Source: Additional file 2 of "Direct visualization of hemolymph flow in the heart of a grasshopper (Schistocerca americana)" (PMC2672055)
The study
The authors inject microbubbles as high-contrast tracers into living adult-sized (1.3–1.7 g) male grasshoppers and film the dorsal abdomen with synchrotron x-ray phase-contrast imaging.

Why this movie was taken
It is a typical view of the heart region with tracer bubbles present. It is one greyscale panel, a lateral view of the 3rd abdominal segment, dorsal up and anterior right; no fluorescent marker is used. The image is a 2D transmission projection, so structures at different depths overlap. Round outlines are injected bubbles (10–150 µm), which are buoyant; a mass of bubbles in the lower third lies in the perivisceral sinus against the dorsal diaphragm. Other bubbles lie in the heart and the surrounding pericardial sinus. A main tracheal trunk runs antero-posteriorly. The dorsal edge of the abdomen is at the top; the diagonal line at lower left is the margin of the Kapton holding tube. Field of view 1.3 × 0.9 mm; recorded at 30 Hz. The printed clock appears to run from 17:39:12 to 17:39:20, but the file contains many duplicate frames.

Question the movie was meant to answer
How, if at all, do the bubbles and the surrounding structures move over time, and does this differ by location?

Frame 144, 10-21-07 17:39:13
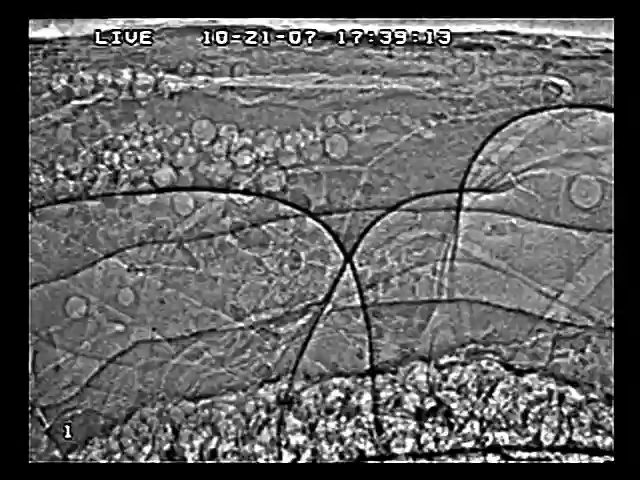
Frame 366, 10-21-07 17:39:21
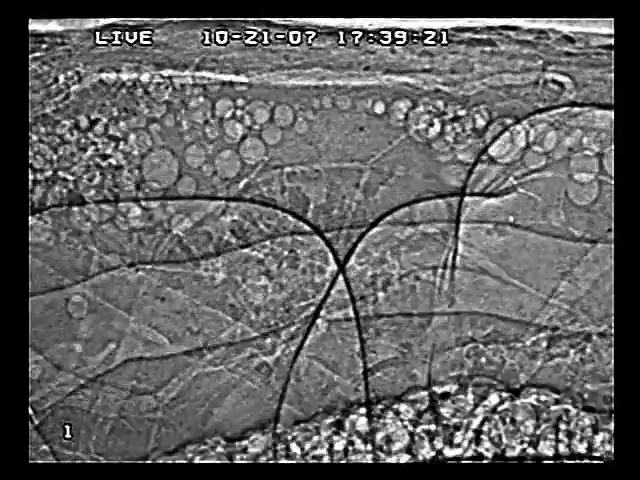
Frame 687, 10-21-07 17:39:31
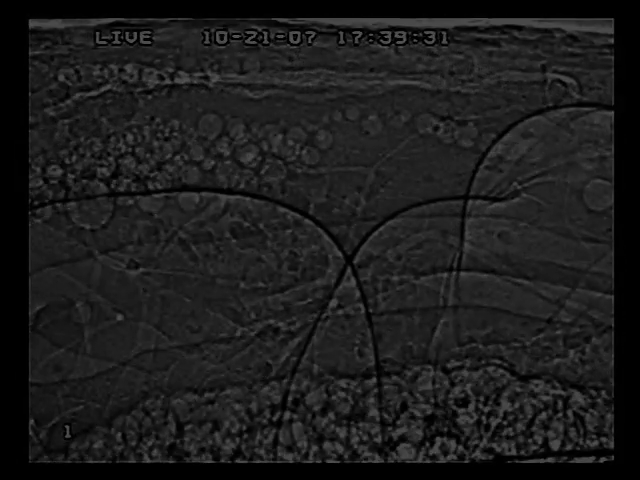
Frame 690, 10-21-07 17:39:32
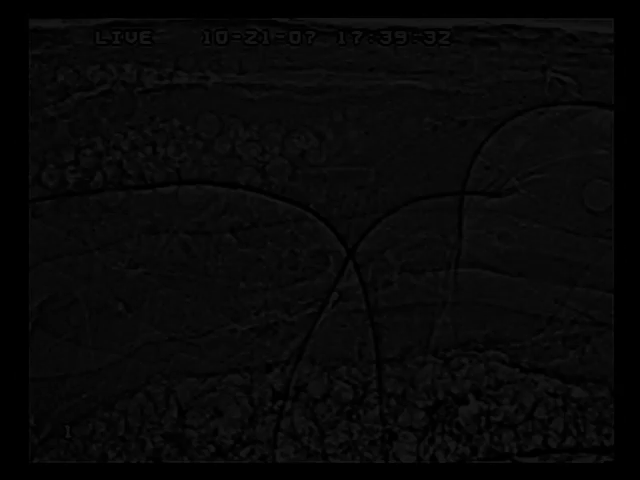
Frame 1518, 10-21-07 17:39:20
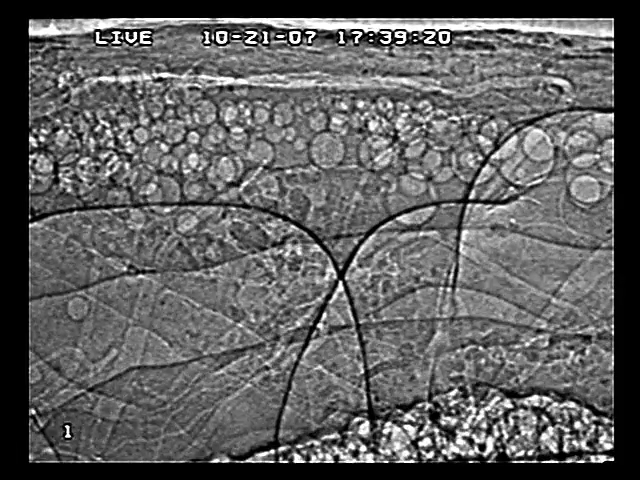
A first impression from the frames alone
The heart-region band closes before the viscera rise, but the two recover almost together. Seen: in all six complete closures measured in the slowed replay, the band narrows about 0.15 s before the perivisceral mass rises. The mass then falls abruptly, and reopening comes with that fall or up to about 0.1 s later. Inference: closure is not started by squeezing from below. A contracting heart may draw the diaphragm and viscera upward, or one motor programme may drive both with a fixed delay, while the visceral fall may assist refilling. The timing is firmer than the cause, and the heart wall was not resolved.

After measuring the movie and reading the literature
Heart roof drops before gut side rises
In one grasshopper, in 17 of 18 heartbeats the roof of the heart got half-way through its closing stroke before the floor of the heart chamber got half-way through its rise, by about a tenth of a second on average, although the two often start nearly together and they relax together.

The first reader saw the bubble-filled heart band close before the mass of bubbles below it rises, and the two recover together. The pattern is real in this animal, but a 0.15 s head start in every beat is too strong: at onset a clear lead appears in only 3 of 7 replay beats, 3 differ by 0.03-0.05 s, and 1 is reversed by 0.17 s because the mass crept up first. The tests of cause (muscle recording, cutting alary muscles, more animals) cannot be run on these files.

The anatomy matters. In the source paper the top of the lower mass is the dorsal diaphragm, and bubbles in the heart mark the dorsal edge of its lumen. So this is the roof of the heart against the floor of its compartment, not heart versus distant gut. The roof is well outlined by bubbles; the ventral edge is not visible.

The slow replay is the first part of the same clip at one third speed. With five duplicates removed, each step is 1/30 s. In seven beats the mass reached half its rise 0.039-0.177 s after the roof reached half its descent, mean 0.115 s. In the 11 further beats at 10 Hz, 10 agreed, mean 0.135 s: 17 of 18 distinct beats in all. At 10 Hz one replay beat also changed sign, a measure of that rate's error. Half-fall differed by about -0.01 s on average, within about 0.07 s per beat. Drift correction, or measuring the mass nearly beneath the heart sample, did not remove the lag.

Much of the midpoint delay is therefore a fast heart roof against a slow diaphragm. The reader's refutation test, sign changing between beats, is partly met at onset and at quarter-rise, and once in 18 at midpoint.

The likely explanation, inferred and not tested, is one heartbeat with a quick muscular wall and a slower, loaded diaphragm that release together. A shared motor command, or breathing movements added to the beat, cannot be excluded. Squeezing from below as the starter is unlikely.

None of five other movies gave a measurable pair of edges, so this rests on one animal and about 20 s.

The paper already plots the diaphragm's motion and its relation to flow in the same segment, in a clip from ten seconds earlier (Fig. 2), but not the heart roof or the delay. Mechanical coupling of heart and suspension is known. Only the within-beat timing is left as new, a modest kinematic detail.

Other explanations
1) Common motor drive (heart plus alary/diaphragm or abdominal muscle) with different contraction speeds: fits beat-by-beat pairing and variable onset; no muscle or nerve record; about 27%.
2) Ventilatory or visceral motion partly independent and superimposed on the beat: the slow pre-rise in beat 2 (mass leads by 0.17 s) and the paper's unlocked tracheal rhythm in another segment (Fig. 3) fit; the traces look paired over 18 beats, but pairing was made by searching around each mass peak, not by counting heart beats separately, so it is weak evidence; about 17%.
3) Squeezing from below starts closure: fits the beat(s) with early mass rise, and is not excluded where onsets are within a frame; at midpoint the order is opposite in 17/18 beats; about 4%.
4) Artefact of slowed replay, duplicates, drift, antero-posterior offset or bubble redistribution: time base, duplicate removal, drift correction and column tests do not remove the lag. Bubbles mark the lumen edge only indirectly; about 2%.

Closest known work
PMC2672055 (opened, source; nearest): same preparation; plots diaphragm motion versus bubble flow. Left as new: only the within-beat timing of heart roof against diaphragm.
PMC10822924 (opened, passages): review of alary muscles; no consistent link of alary muscle and heart rates, severing can collapse the heart chamber, and systole in Calliphora lengthens elastic dorsal fibres of the alary muscles (Jensen 1973, cited there). Same idea of mechanical coupling; no timing of this kind in the passages read.
PMC2944847 (opened, passages): mosquito ventral abdominal contractions timed against periods of heart direction; coupling of bouts, not a within-beat delay.
PMC3061581 (opened, passages): MRI of Manduca at 316 ms per frame; too slow to see this delay.
PMC7603477 (cockroach heart in three dimensions): abstract only, not opened.

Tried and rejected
Edge tracking by dynamic programming on the mass top missed the visible boundary and was dropped. A texture-threshold tracker followed both boundaries with a few spikes, median-filtered at 30 Hz but unfiltered at 10 Hz. 10% crossings and peak-velocity lags were noisy: 10% ran from -0.128 to 0.284 s and peak velocity at closure from -0.033 to 0.4 s; peak velocity at recovery put the mass 0.057 s earlier on average, slightly against exact simultaneity. Edge windows at x=160 and x=205 agreed poorly with the main trace, so propagation along the heart was not assessed. Kymographs of S3, S4, S5 and S7 gave no usable pair. Searches returned no within-beat timing of heart roof and diaphragm. Long-term drift of the two rhythms could not be tested in a 20 s clip.

